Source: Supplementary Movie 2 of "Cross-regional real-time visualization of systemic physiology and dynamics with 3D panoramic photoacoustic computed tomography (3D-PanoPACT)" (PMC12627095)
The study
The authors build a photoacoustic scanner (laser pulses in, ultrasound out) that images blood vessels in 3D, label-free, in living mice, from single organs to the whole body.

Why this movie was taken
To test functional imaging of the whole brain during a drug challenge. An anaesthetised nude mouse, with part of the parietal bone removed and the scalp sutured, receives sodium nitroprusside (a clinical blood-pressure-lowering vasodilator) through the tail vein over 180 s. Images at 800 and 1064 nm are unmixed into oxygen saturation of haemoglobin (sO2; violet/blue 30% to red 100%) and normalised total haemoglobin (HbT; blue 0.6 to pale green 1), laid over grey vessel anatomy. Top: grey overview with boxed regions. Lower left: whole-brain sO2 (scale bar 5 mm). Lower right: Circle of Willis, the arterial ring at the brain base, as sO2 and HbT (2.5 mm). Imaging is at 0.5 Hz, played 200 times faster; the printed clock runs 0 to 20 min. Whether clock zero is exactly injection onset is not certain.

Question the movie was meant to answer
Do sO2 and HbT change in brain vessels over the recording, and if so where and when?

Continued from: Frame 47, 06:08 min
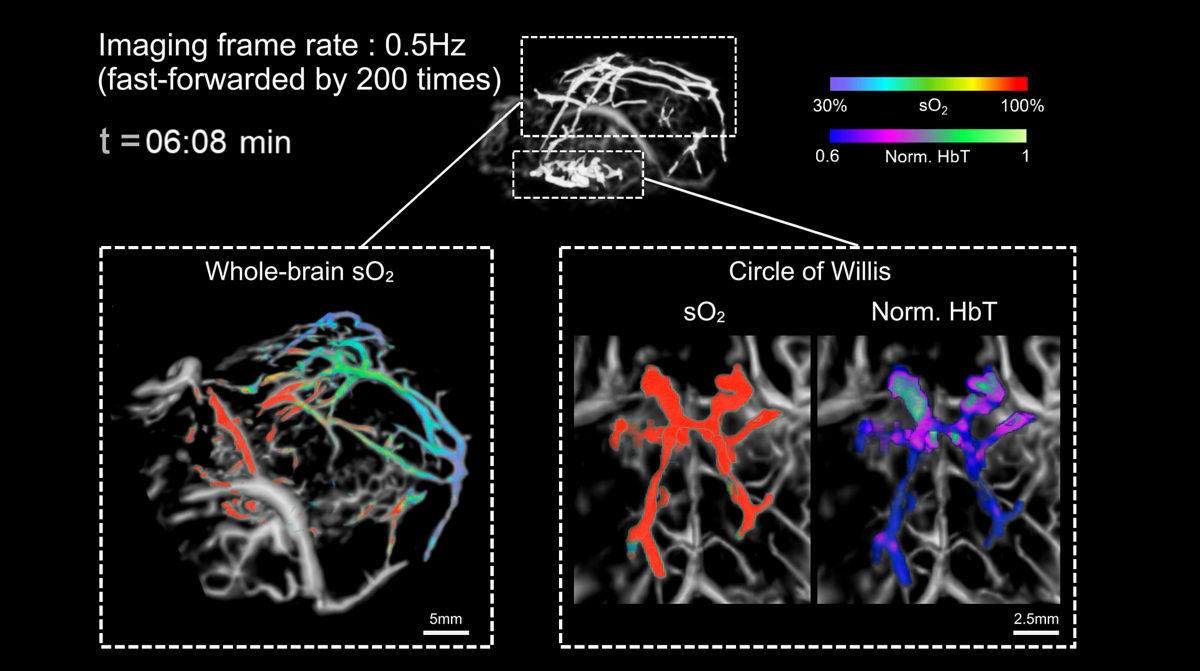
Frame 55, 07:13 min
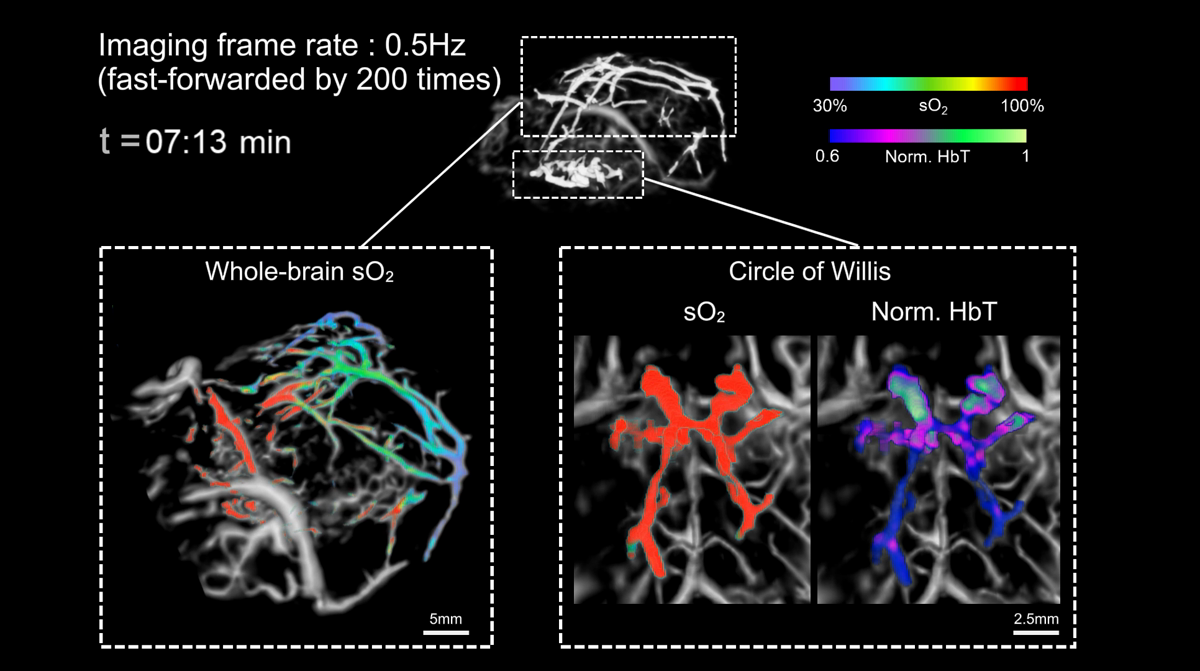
The brain's oxygen balance has settled at a lower level while the arterial ring stays refilled. The superficial drainage stops losing oxygen: the main trunk near the crown stays near 58% sO2, the loop near 53%, and the peripheral trunk and crown's outer edge hold lower readings with no sustained fall or recovery. Oxygen delivery and use have probably reached a new balance, with tissue still taking more from each volume of blood than at the start.

In the Circle of Willis, most of the HbT gain had come by 06:08. It now climbs a little further in one upper branch end and both lateral branches, and the upper part of one long limb, which has begun to lift off the scale's floor, rises slightly too. The other branch end is level. The gain reaches several connected segments, which fits wider or better-filled arteries, though concentration of the blood or a change in light passing through the desaturated surface vessels could contribute. Arterial sO2 stays near 100%.

The plateau argues against progressively failing flow, but without a venous rebound, fuller arteries still do not show that tissue perfusion has recovered.

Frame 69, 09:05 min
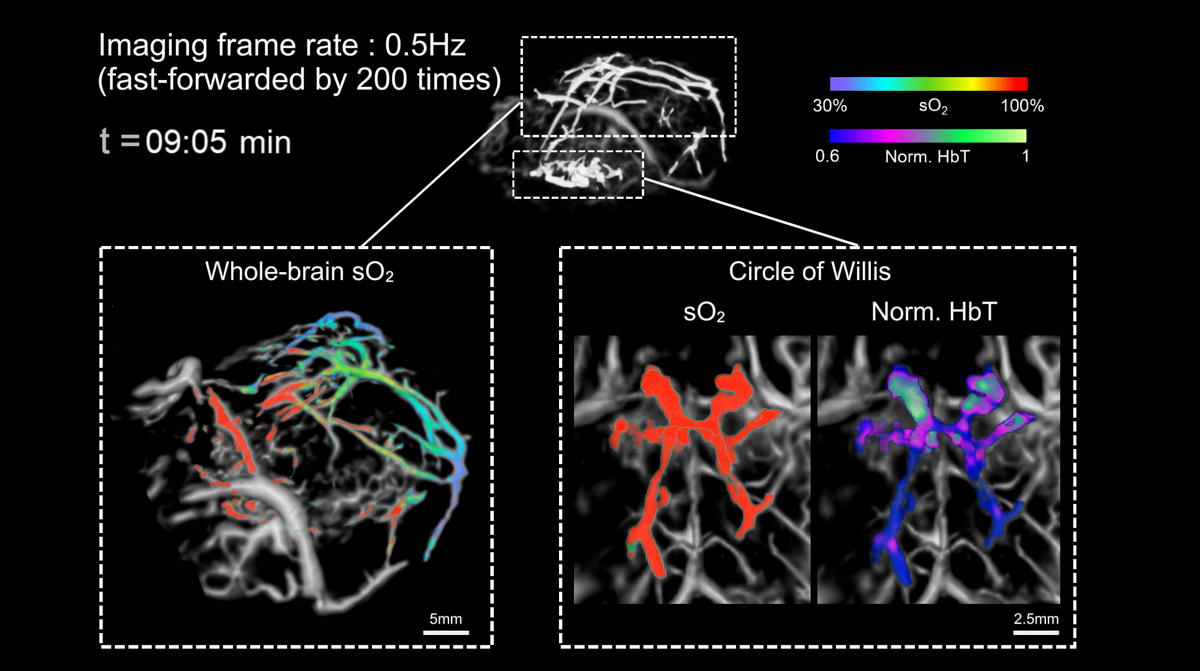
The brain's superficial drainage is beginning to regain oxygen, so the balance between delivery and use is probably easing. The long lower branch leads, rising from about 70% to 84% sO2 along its middle by 09:05. The main trunk near the crown, the loop and the peripheral trunk gain only about 3–6 points from their low plateau. This recovery is slower than the earlier fall and incomplete, and the crown's outer edge and the far peripheral trunk stay low.

Tissue flow is probably improving as nitroprusside's effect fades and pressure returns, so each volume of blood gives up less oxygen. Lower metabolic demand, or impaired oxygen use from cyanide, could also raise venous sO2, but neither is measured here.

The Circle of Willis stays near 100% sO2 and its HbT has largely levelled off, so its refilling precedes the venous rebound by minutes. That order fits basal arteries filling before downstream flow is restored, though blood content alone cannot show this.

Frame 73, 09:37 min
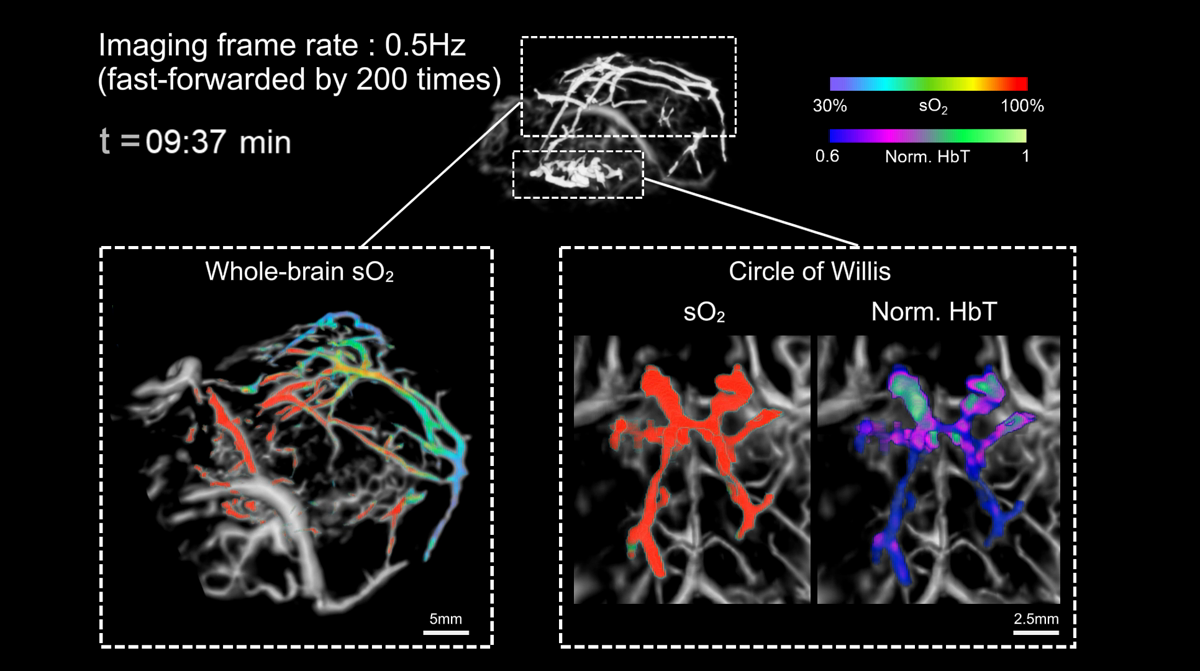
The brain's superficial vessels are regaining oxygen faster, so delivery is probably catching up with use. The main trunk near the crown goes from about 64% to 80% sO2 at the 09:37 update, its connecting branches rise with it, and its long lower branch moves close to the ceiling. Since they rise together, a local unmixing error is less likely, but the late jump still has to persist to count as a sustained change. The loop and peripheral trunk gain less, and the crown's outer edge stays low, so recovery is uneven. Those vessels may drain tissue that is still poorly perfused, or they may simply have started lower.

The Circle of Willis stays near 100% sO2, while its HbT shows no shared trend: one lateral branch and a spot on a long limb slip slightly, and the other lateral branch edges up. Basal filling has therefore stopped rising as downstream oxygen improves, which suggests that the venous recovery comes from better flow through the tissue or lower demand rather than from still fuller basal arteries.

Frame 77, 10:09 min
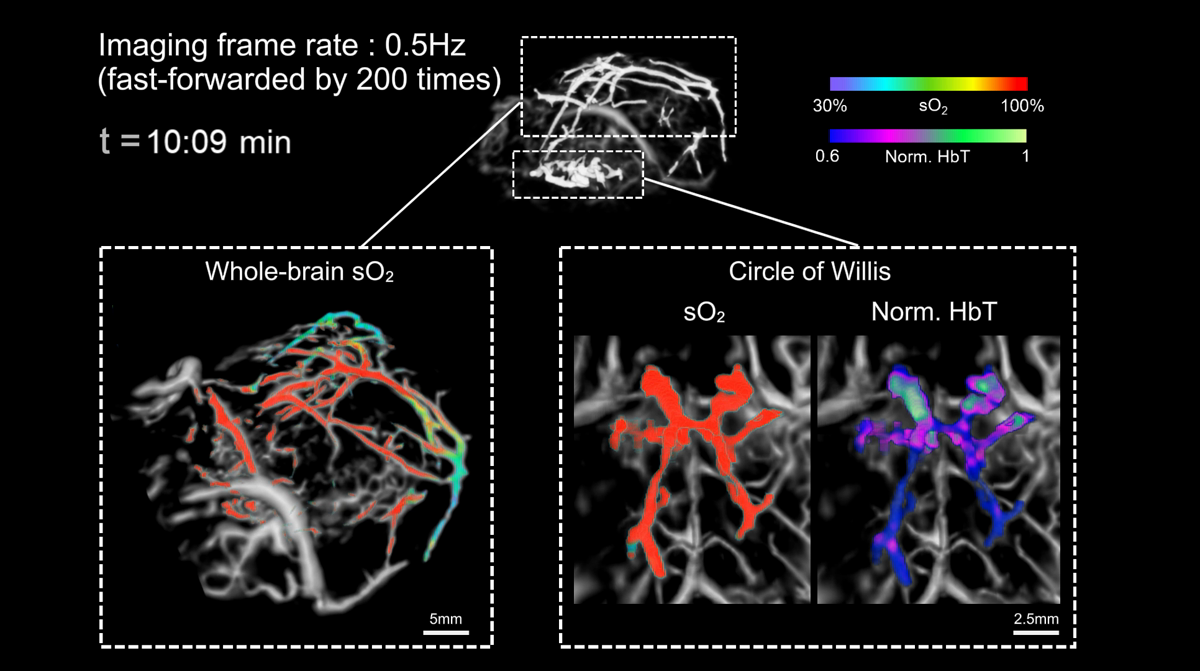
The brain's superficial drainage recovers the rest of its lost oxygen by 10:09, so delivery has probably caught up with use across a wide territory. The gain at 09:37 persists. The main trunk near the crown is now back near 100% sO2 and the loop rises from about 65% to 90%. The crown's outer edge climbs from about 46% to 62%, its starting level. Both strands of the upper peripheral trunk climb from low-to-mid range to nearly 80%, already above where they started, so lasting local underperfusion looks unlikely, and tissue there may be receiving more flow than before.

Such a shared change fits a systemic cause, such as returning arterial pressure lifting flow throughout the brain. The whole-brain map refreshes only about every half minute, so the rise may have been less abrupt than it looks, and a shift in the two-wavelength unmixing could also move many vessels at once.

The Circle of Willis barely changes: sO2 stays near the ceiling, the small low spot on the first limb's end branch is as it was at the start, and HbT wavers without a common direction. Venous oxygen can therefore recover without further basal filling.

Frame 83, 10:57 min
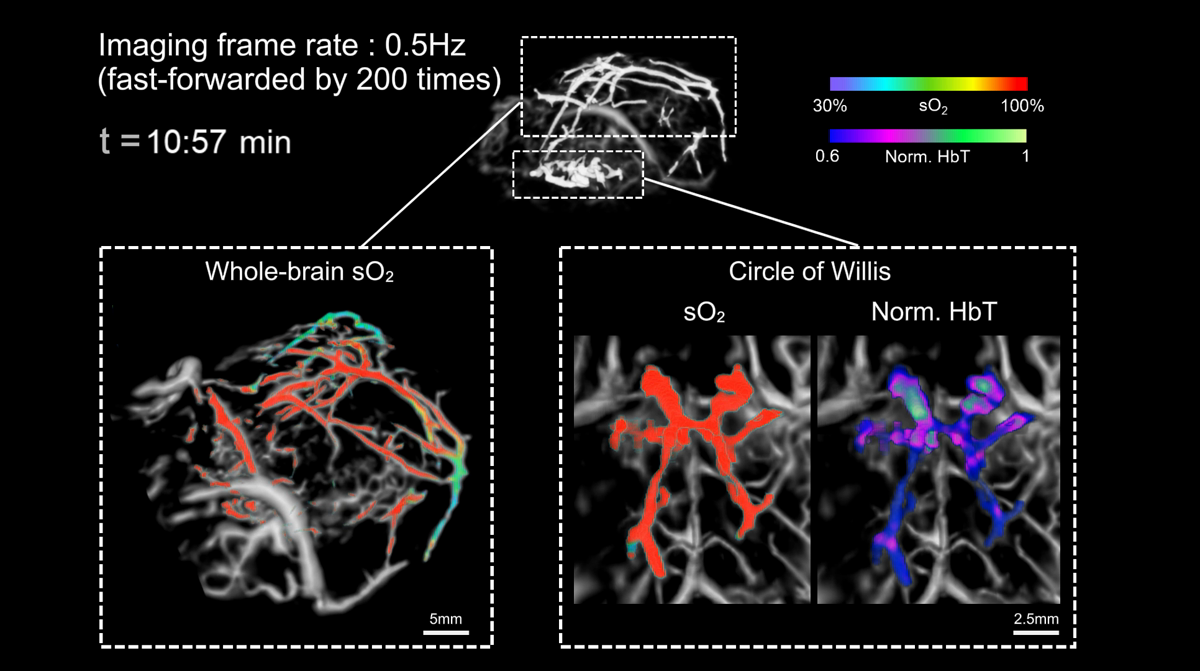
The brain's superficial drainage keeps the oxygen it regained and adds more, so the recovery at 10:09 was not a passing fluctuation. The main trunk near the crown stays near 100% sO2, the loop edges higher, and the upper peripheral trunk reaches about 89% by 10:57. That is well above its starting value of about 64% and its early peak of about 73%, and the far end of the trunk also passes its starting level, from about 50% to 60%. Where the scale leaves room to see it, extraction has therefore dropped below its level at the start. This fits a flow overshoot after the low-flow period, as relaxed arterioles receive returning pressure, although lower demand or an unmixing shift could do the same.

The Circle of Willis now gives back much of its haemoglobin: HbT is level until about 10:41, then drops by 10:57 in both upper branch ends and, most strongly, one lateral branch, from about 0.73 to 0.66, while arterial sO2 stays near the ceiling. Basal arteries regaining tone as nitroprusside's effect fades could hold less blood while tissue flow stays adequate, but falling pressure, dilution or altered light reaching the skull base could also lower HbT. The sustained venous oxygen argues against a new shortfall in flow.

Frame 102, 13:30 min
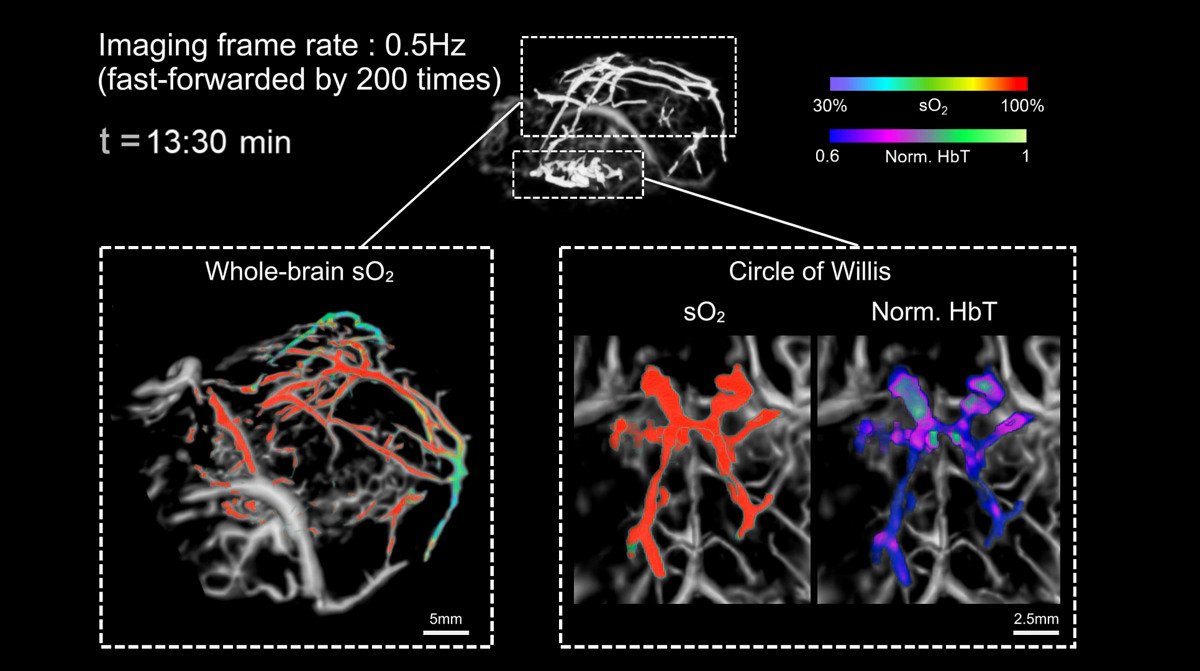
The brain's oxygen balance has nearly settled, with delivery keeping pace with use. The superficial vessels dip together once, at about 11:21, when the upper peripheral trunk loses about 5 points and the loop about 2, and recover by about 12:00. So brief and shared a dip could be a passing change in pressure or breathing, or a measurement wobble. The loop and main trunk then hold near the ceiling, the crown's outer edge stays slightly above its starting level, and the upper peripheral trunk remains near 90% sO2, well above where it began. The far end of the peripheral trunk stays much lower, near 58%, but it too is above its start, so it probably carries normally more depleted blood rather than draining tissue short of flow.

In the Circle of Willis, arterial sO2 stays near 100%. HbT wavers by a few hundredths with no shared trend: one lateral branch regains some while the other and one upper branch end slip. It has settled between its low at about 4–5 min and its later peak. That mixed pattern argues against continuing dilution or a renewed pressure drop, which should lower the segments together. Arterial tone and pressure have probably steadied as nitroprusside's effect fades, though neither is measured.

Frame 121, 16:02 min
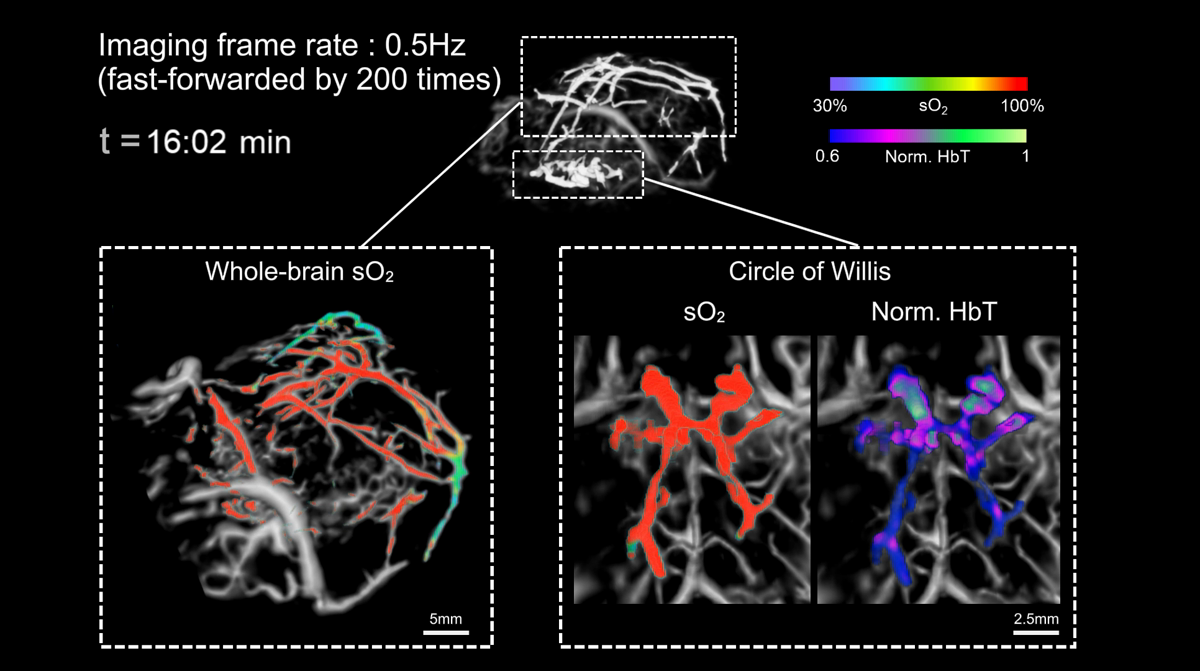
The brain's oxygen balance is essentially steady, with delivery and use matched for about two and a half minutes. The crown's main trunk and loop stay near 100% sO2, and the crown's outer edge keeps its lower readings. The only venous change is a slow crest in the peripheral trunk: its upper strands and its far end gain 3–6 points until about 15:00, then give back about half or less by 16:02. Extraction there probably reached its lowest point of the recording and is beginning to return, although the shift is small enough to be drift.

In the Circle of Willis, sO2 stays near the ceiling and HbT is level within its usual wobble, with no segment moving in a way the others share. There is no sign of renewed hypotension. The stable venous oxygen supports nitroprusside's effect having largely worn off, although the capped scale could hide small changes in the fullest vessels.

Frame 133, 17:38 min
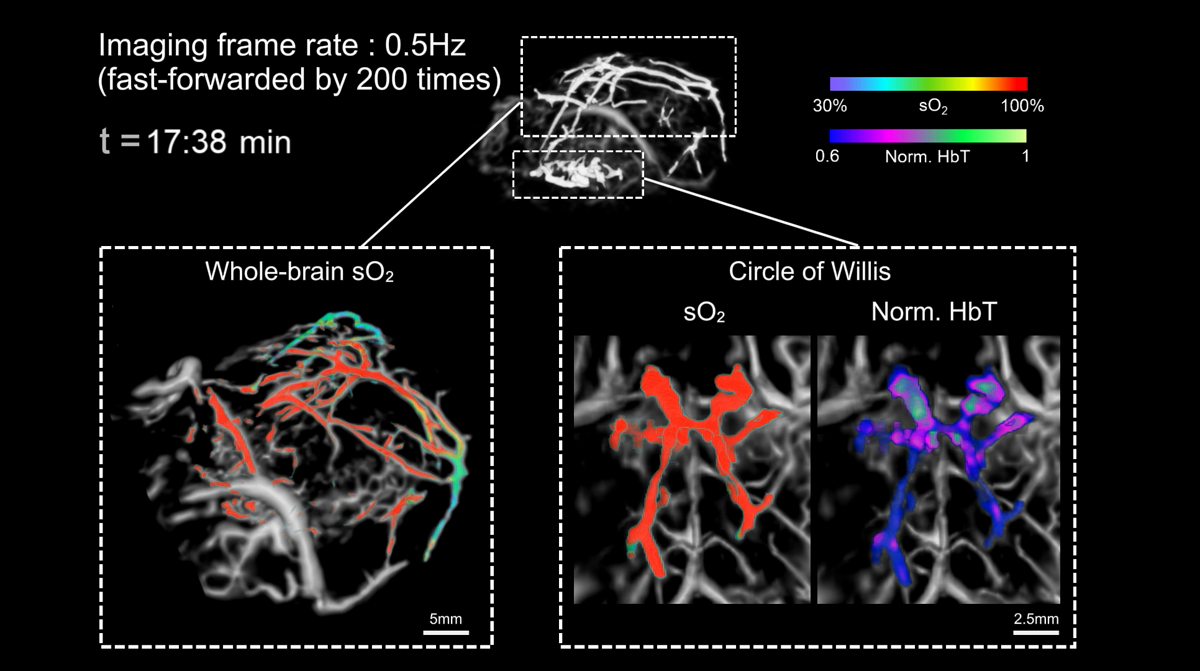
The brain's oxygen balance stays close to its recovered level, with no clear second response. The crown's main trunk and loop remain near 100% sO2, the outer edge keeps its low readings, and the Circle of Willis stays at the arterial ceiling apart from a tiny lower spot at the end of one long limb. The venous shift is in the peripheral trunk, where the outer of its two upper strands drops from about 91% to 83–86% from 16:26 onward and the other strand slips by about 3 points. Both are still well above their starting values, so this looks like extraction drifting back from an unusually low level rather than a new shortage, though drift in unmixing could look the same.

HbT changes in opposite directions within the ring: one lateral branch loses a little while the central junctions and the opposite lateral branch hold or edge up. A fall in pressure or dilution should lower these connected segments together, so local changes in calibre or signal are more likely. Flow is probably meeting demand, although it is not measured and the capped scale could hide a small fall in the fullest vessels.

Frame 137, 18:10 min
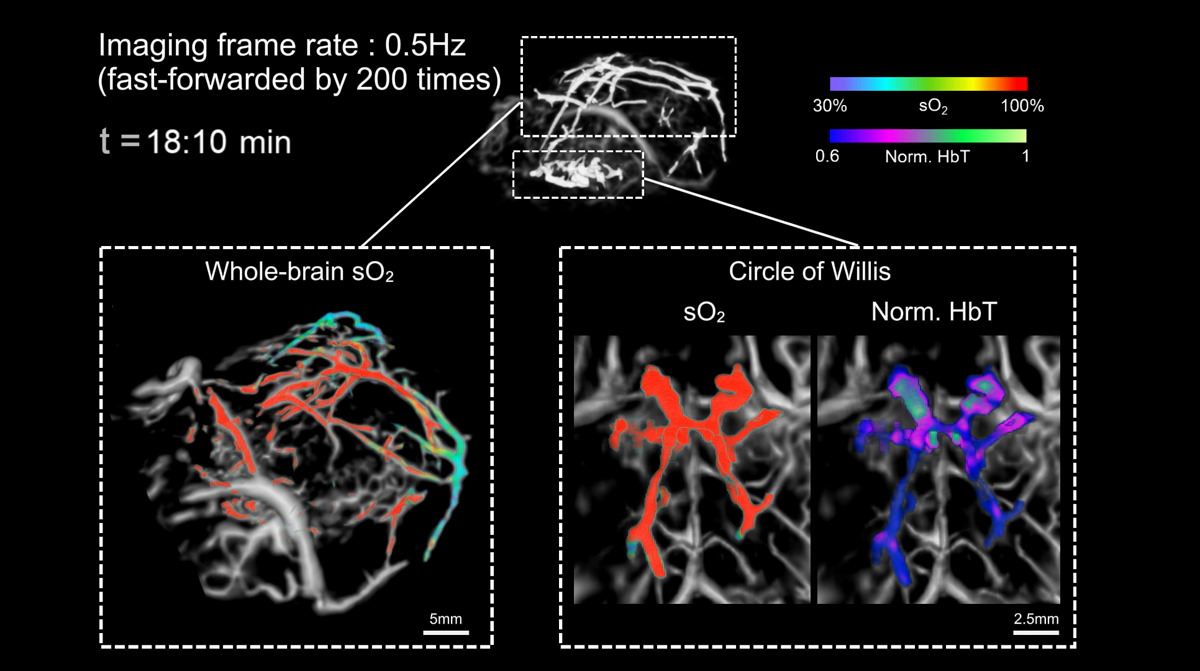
Part of the brain's superficial drainage loses oxygen again, mainly in the outer strand of the peripheral trunk and where the trunk's strands join. By the 18:10 update that outer strand has dropped from about 85% to 61% sO2, the link between the strands and the trunk's far end have fallen, the middle and tail of the long lower branch have left the ceiling, and the crown's outer edge is slightly lower. The strand that continues from the crown does the opposite, rising from about 87% to 93%, and the main trunk and most of the loop stay near 100%, though the cap could hide a small fall.

Parallel vessels moving in opposite directions do not fit a fall in arterial oxygenation or pressure, or an unmixing shift, that affects the whole brain equally. The tissue drained by the outer strand may be extracting more oxygen because local flow has dipped or demand has risen, or blood may be reaching this confluence by a different route. Because the outer strand had been far above its starting value of about 62%, part of this is a return to where it began. Nitroprusside usually wears off within minutes, so the drug itself is a less likely trigger.

The Circle of Willis stays near the arterial ceiling with HbT almost level. The slight slip at 17:38 may have been the start of this, but such an abrupt step must persist to be trusted.

